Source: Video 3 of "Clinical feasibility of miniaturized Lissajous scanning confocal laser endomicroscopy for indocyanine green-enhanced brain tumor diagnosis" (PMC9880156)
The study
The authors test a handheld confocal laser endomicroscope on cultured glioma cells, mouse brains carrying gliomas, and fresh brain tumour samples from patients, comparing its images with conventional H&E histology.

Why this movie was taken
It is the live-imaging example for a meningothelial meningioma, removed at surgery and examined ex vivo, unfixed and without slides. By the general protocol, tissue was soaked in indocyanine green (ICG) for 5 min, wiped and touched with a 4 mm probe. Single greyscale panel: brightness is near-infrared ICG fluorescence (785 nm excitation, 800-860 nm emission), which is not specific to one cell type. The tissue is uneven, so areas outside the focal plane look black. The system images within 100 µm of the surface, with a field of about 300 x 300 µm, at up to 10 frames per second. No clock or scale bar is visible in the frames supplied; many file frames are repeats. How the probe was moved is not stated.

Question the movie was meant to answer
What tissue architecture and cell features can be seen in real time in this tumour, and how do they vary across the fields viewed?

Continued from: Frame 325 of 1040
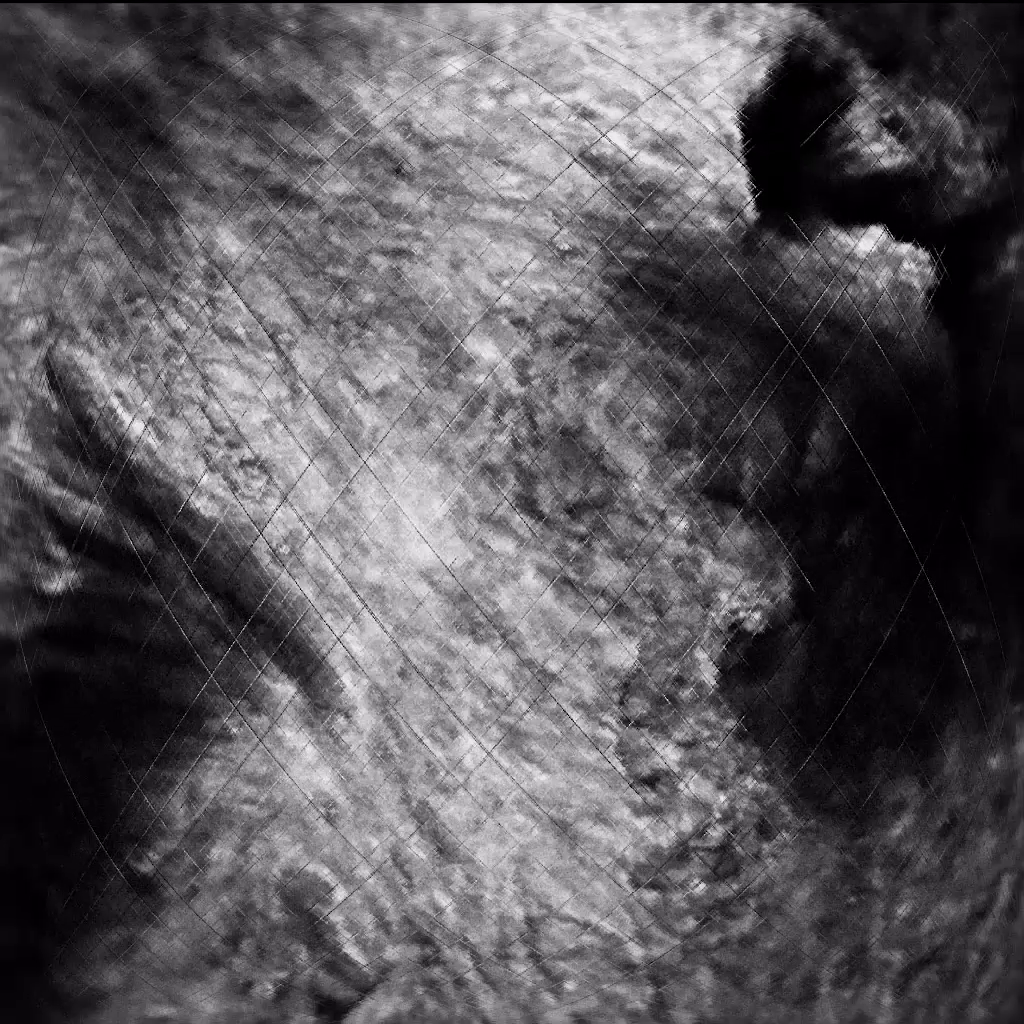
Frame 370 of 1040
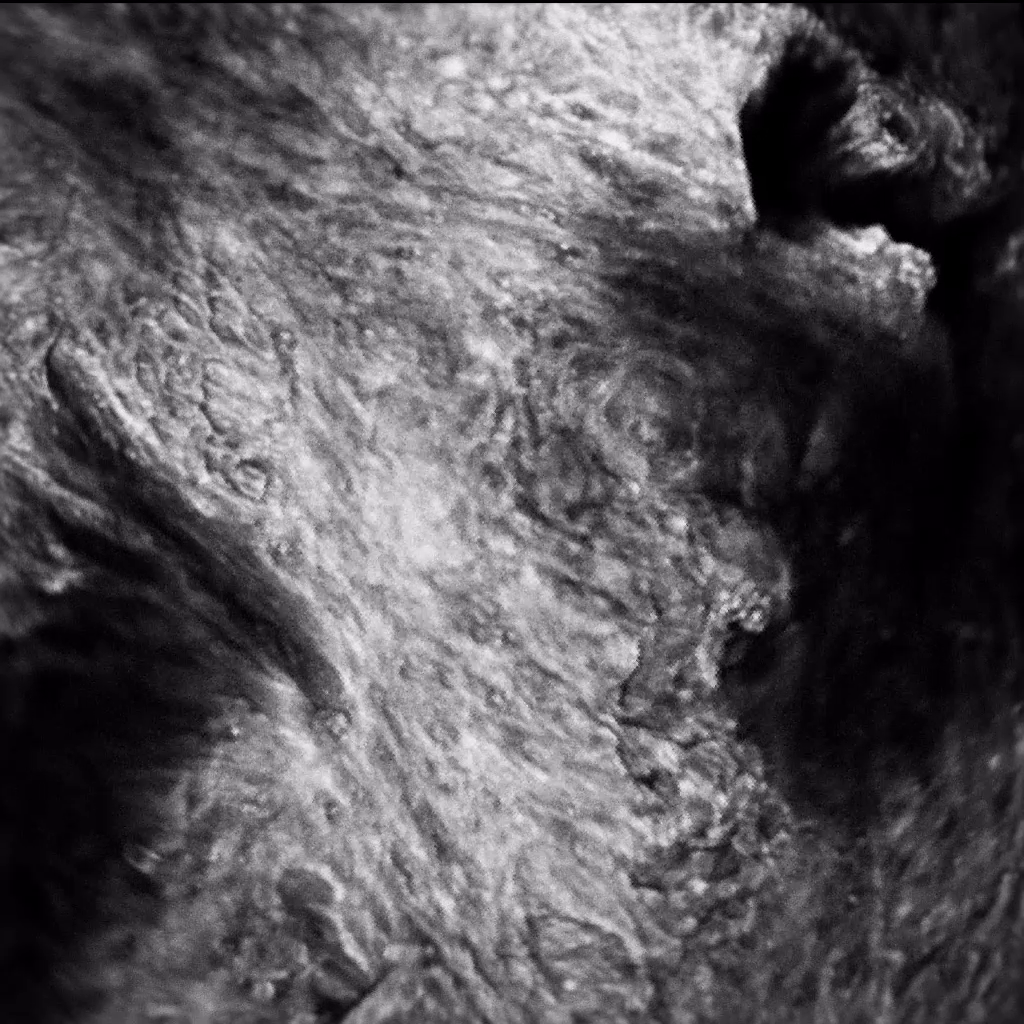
The meningioma holds its architecture after the slip, and the whorl is again readable as nested layers around a bright core. It recovers as soon as the crosshatch clears and then persists, so the earlier loss of its layers was mostly motion during scanning. Cells neither unwrapped nor rewrapped.

The small angular contour beside the cleft now shows more than one curved line around its centre, which favours a miniature whorl of one or a few enclosed cells, though a cross-cut capillary is still possible. In the tissue island beyond the gap, curved layers surround a dark centre. That could be a second whorl around a nucleus or space, but a dark centre fits a small vessel better than the bright-cored whorl does. If these are whorls, meningothelial wrapping recurs at several sizes within one field, alongside the aligned streaks. ICG staining shows no sustained fading or spread.

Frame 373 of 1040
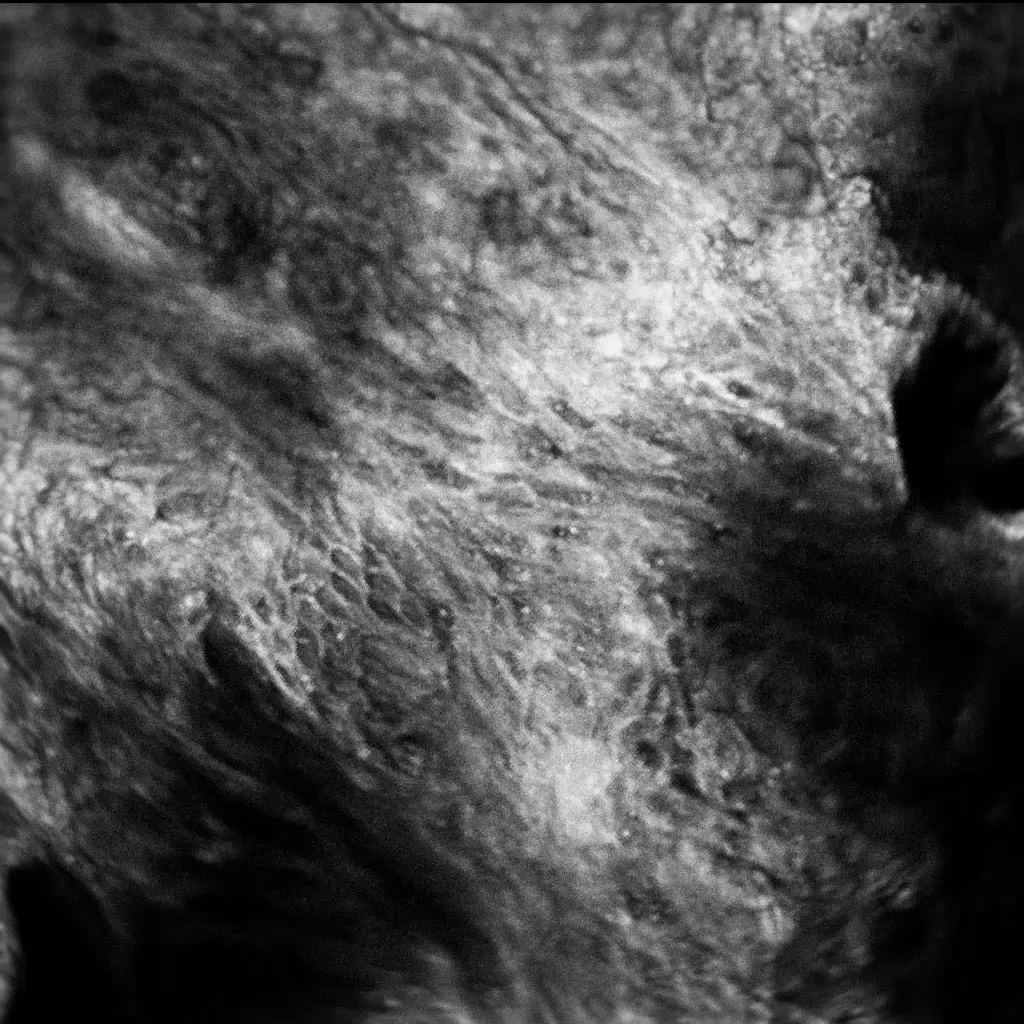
The meningioma tissue appears displaced as one piece under the probe, roughly 90 µm in a single step if the field is 300 µm, and then holds still. The cleft, the gap and the brightly stained patch between them keep their spacing, so this is not cell migration. Unlike the earlier slip, the step leaves no blurred or mixed image, so a cut in the recording is likelier than a witnessed slide.

The optical section has also changed, back toward that of the opening view. Beside the cleft, where the winding swirl lay, the same mesh of dark ovals about 10 µm across returns within bright rims, while the whorl fades to faint arcs in shaded tissue. Ovals and swirl are therefore probably layers at different depths of one lobule, and neither texture replaced the other. Neighbouring ovals share thin rims, which fits cell bodies, or nuclei embedded in stained cytoplasm, better than scattered spaces.

Newly exposed tissue includes small rounded, bright-rimmed profiles along a ragged edge, probably loosened cells or cross-cut processes, and a long dark double line that could be a thin septum or collapsed capillary.

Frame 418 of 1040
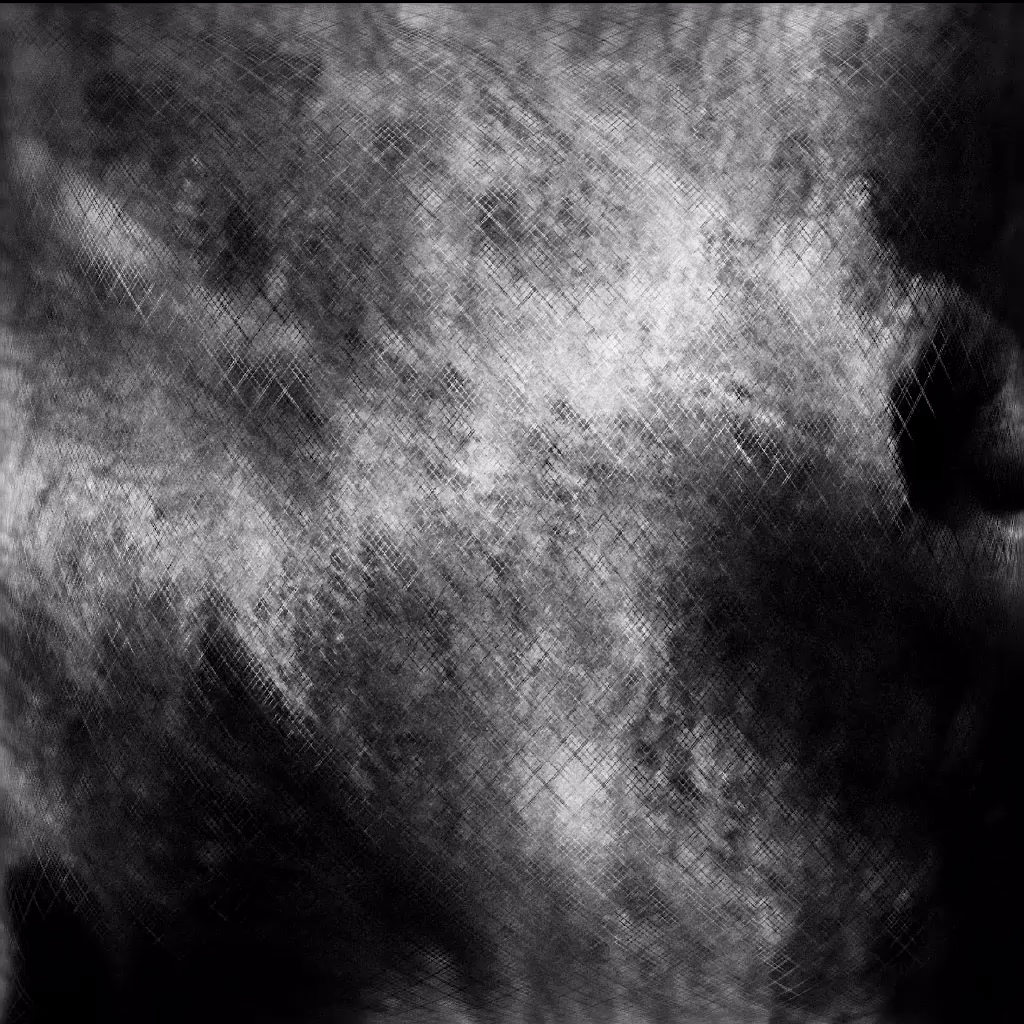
The meningioma held still for nearly all of this interval; only at its end does fine cell detail vanish abruptly under a dense crosshatch. The gap, the cleft and the bright patch keep their places, and ICG staining keeps its broad distribution, so the cells have not lost their borders or their dye. The probe or tissue probably moved during that scan, perhaps with a change in depth.

The steady view beforehand shows another whorl. In the dim tissue beside a bright streaked band, far from the cleft, curved layers nest along one side of a dark patch, with a small ring-like profile nearby. They are probably wrapped meningothelial cells that are weakly stained or only partly in focus.

The view also links two textures. Beside the cleft, the rimmed dark ovals form a mesh, and farther away they lengthen into narrow, parallel profiles roughly 15-20 µm long if the field is 300 µm. This gradation suggests one population of cells, or their nuclei, cut across near the cleft and more lengthwise beyond, strengthening a cellular origin for many of the streaks. Collagen may still lie between them. Tiny bright dots beside some dark profiles could be cytoplasmic granules or trapped dye.

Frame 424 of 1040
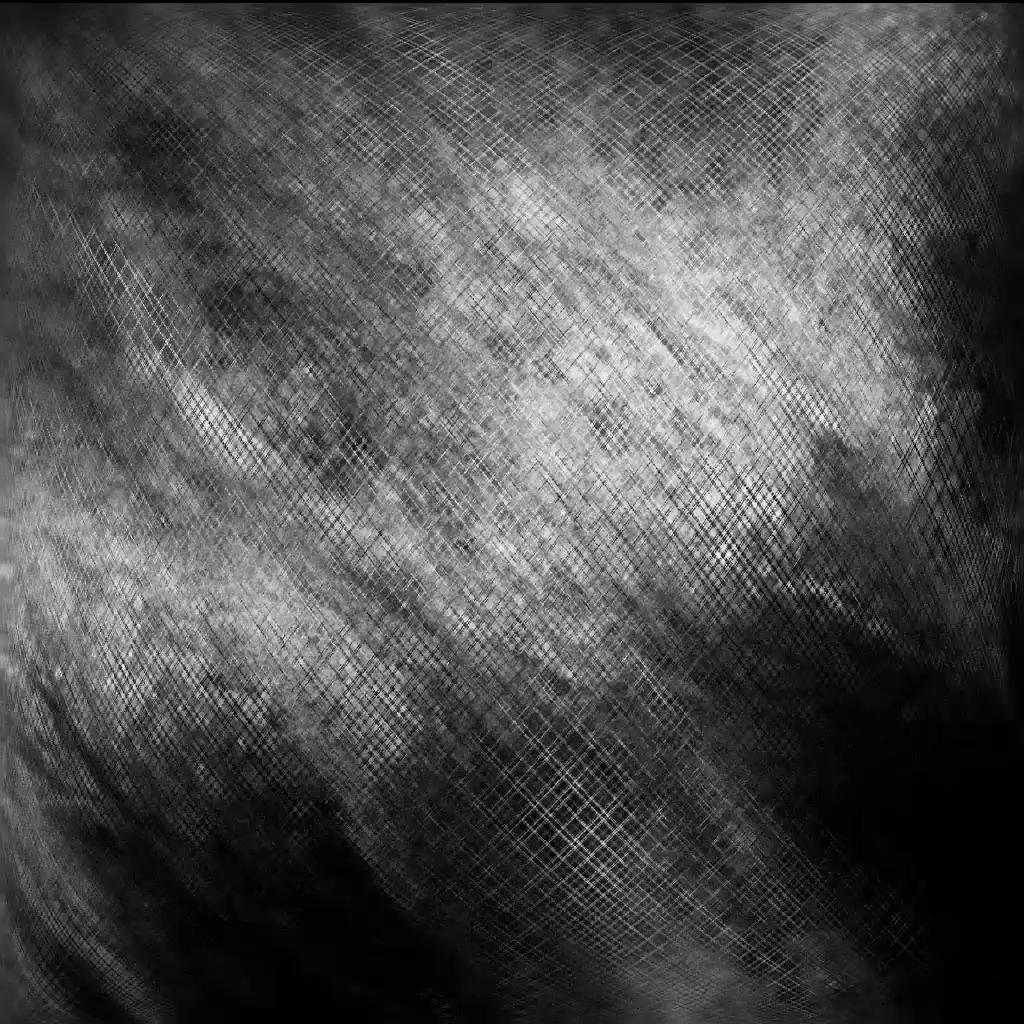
The meningioma tissue is carried as a block beneath the probe again, by roughly 70 µm if the field is 300 µm. A bright streaked band and a dark patch in the dim tissue beside it move together and keep their spacing, while the sharply edged gap leaves the view. Cells crawling or pulling apart could not displace a whole sheet this quickly and in step, so the probe or specimen moved. This confirms motion as the cause of the detail lost at the end of the last interval; the depth change I suggested there remains unproven.

A crosshatched ghost of the bright patch lingers at its old site, so the image mixes views from before and after the move. The beaded, cell-sized texture now crossing the sheet therefore cannot be trusted as cell borders or nuclei. ICG staining stays strong in the displaced sheet, with no sign of general dye loss. The newly exposed tissue is too blurred to identify.

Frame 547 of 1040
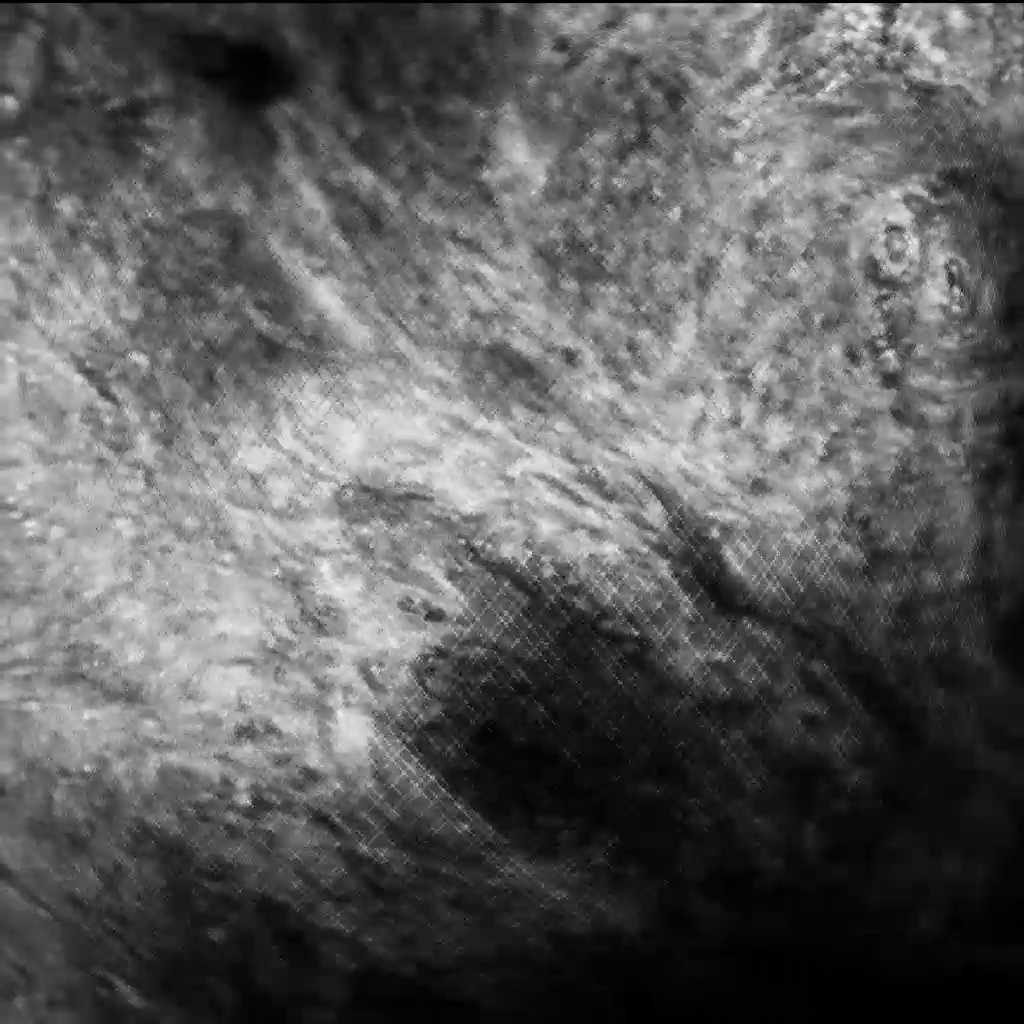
The meningioma reveals its clearest whorls yet as tissue slides diagonally under the probe, about 125 µm in all if the field is 300 µm, and comes back into focus. Beside the bright streaked band, the dim layered patch seen before the slide resolved into concentric layers roughly 60-70 µm across, at first more brightly stained than the whorl at the right margin. It is now almost black again although the band beside it remains. The tissue moved by only a few micrometres while it darkened, so that whorl has probably left the focal plane rather than come apart. The shaded patch is a direct example of black areas hiding intact tissue.

At the right margin, a second set of nested layers encloses small ring-like profiles about 10-15 µm wide with darker contours inside bright rims. They are probably individual cells wrapped by neighbours, but cross-cut capillaries or early psammoma bodies remain possible. Streaks still run between the whorls, strengthening the picture of meningothelial lobules joined by aligned cells or collagen.

The dark cleft between them looks wider, perhaps because of depth or probe pressure; nothing shows cells actively separating. ICG staining remains strong, without general fading.

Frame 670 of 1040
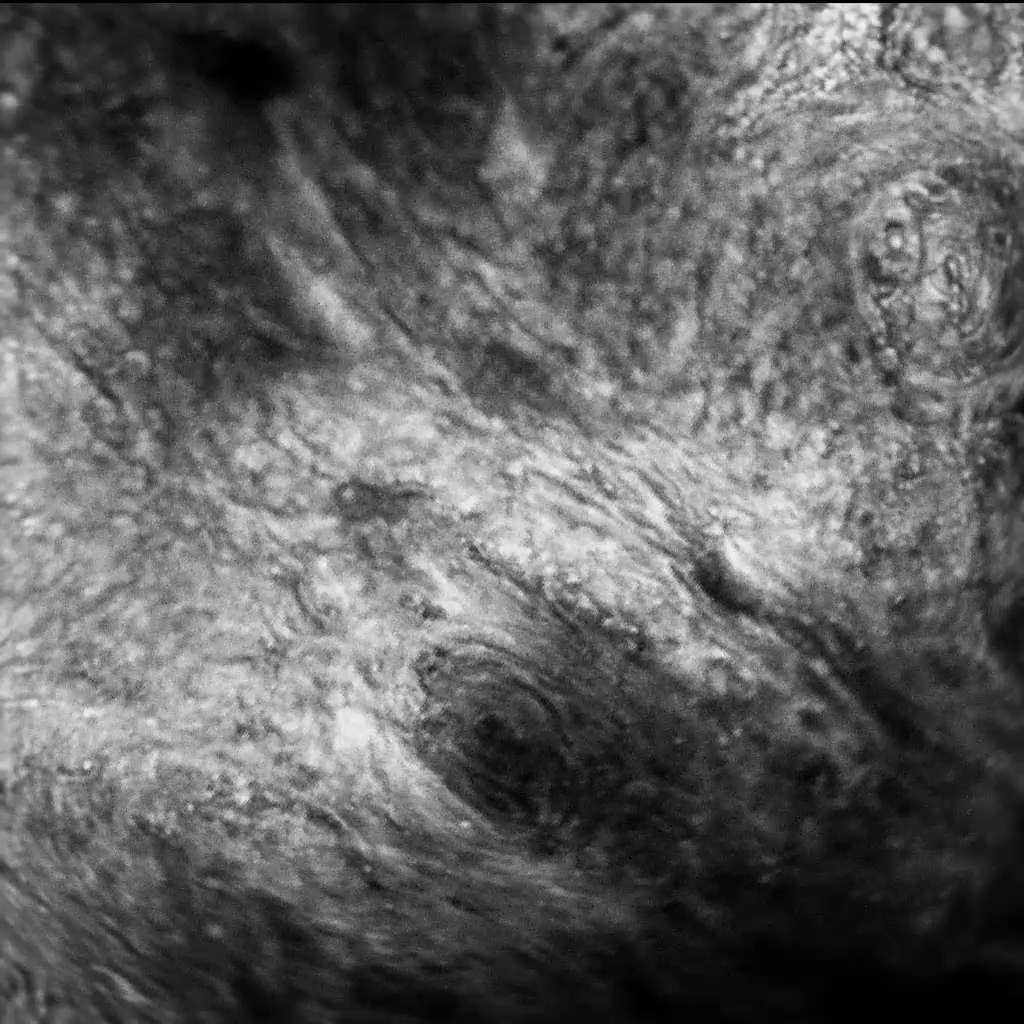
The meningioma's whorls prove to be stable structures that the optical section enters and leaves. In the shaded patch, concentric layers reappear, fade almost to black, then return at the same site with the same arcs, now only partly dimmed. Cells could not unwrap and rewrap so exactly, so this confirms the earlier focus explanation. As the whorl clears, tissue toward the upper left darkens, and the reverse also happens, which points to a rocking depth or tilt rather than dye loss. The dark cleft narrows when the whorl is in focus, so its earlier widening was not separation of cells.

The right-hand whorl now closes into nearly complete layers, roughly 50 by 65 µm if the field is 300 µm, around at least two ring-like profiles. Enclosure of several profiles favours cells wrapped by flattened neighbours over a single cross-cut vessel, though small capillaries or early psammoma bodies inside remain possible. The thin dark arcs are probably flattened nuclei or gaps between wrapped processes.

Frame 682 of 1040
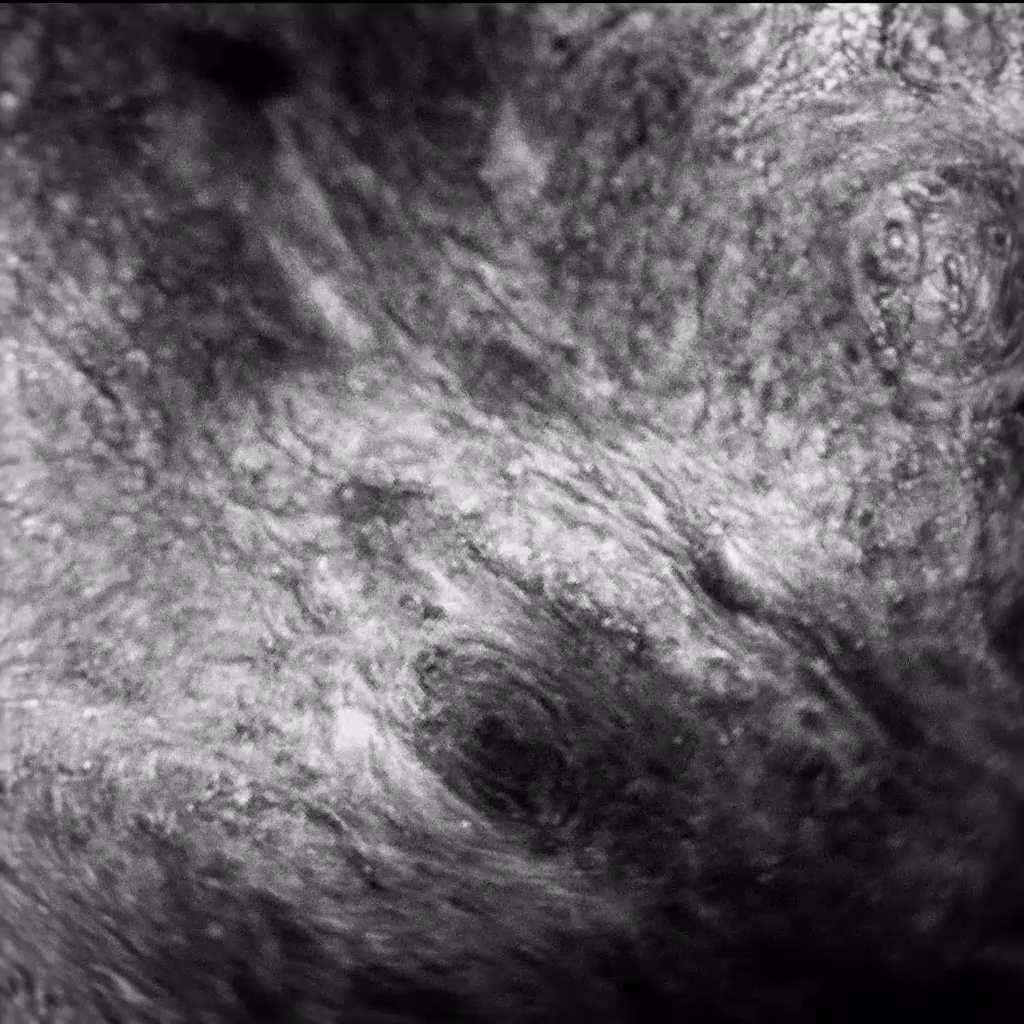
The meningioma shows no cell movement or remodelling in this interval. Both whorls, the aligned band and the cleft hold their positions, and the layers of the shaded whorl stay readable instead of fading in and out, so the depth rocking has paused. ICG staining keeps its distribution, with no sign of dye loss.

The steady view helps with the tissue between the whorls and the far left edge. There, small rounded profiles, roughly 6-10 µm across if the field is 300 µm and some with bright rims, persist beside the dim patch and give way to short, slanted streaks. They are probably small cell bodies or processes cut across, with the streaks being similar elements cut lengthwise, though collagen bundles could look alike. An irregular dark patch about 27 µm long keeps a bright dot at one end. Its grey interior suggests weakly stained or slightly out-of-focus tissue more than an empty space, but a small vessel remains possible.

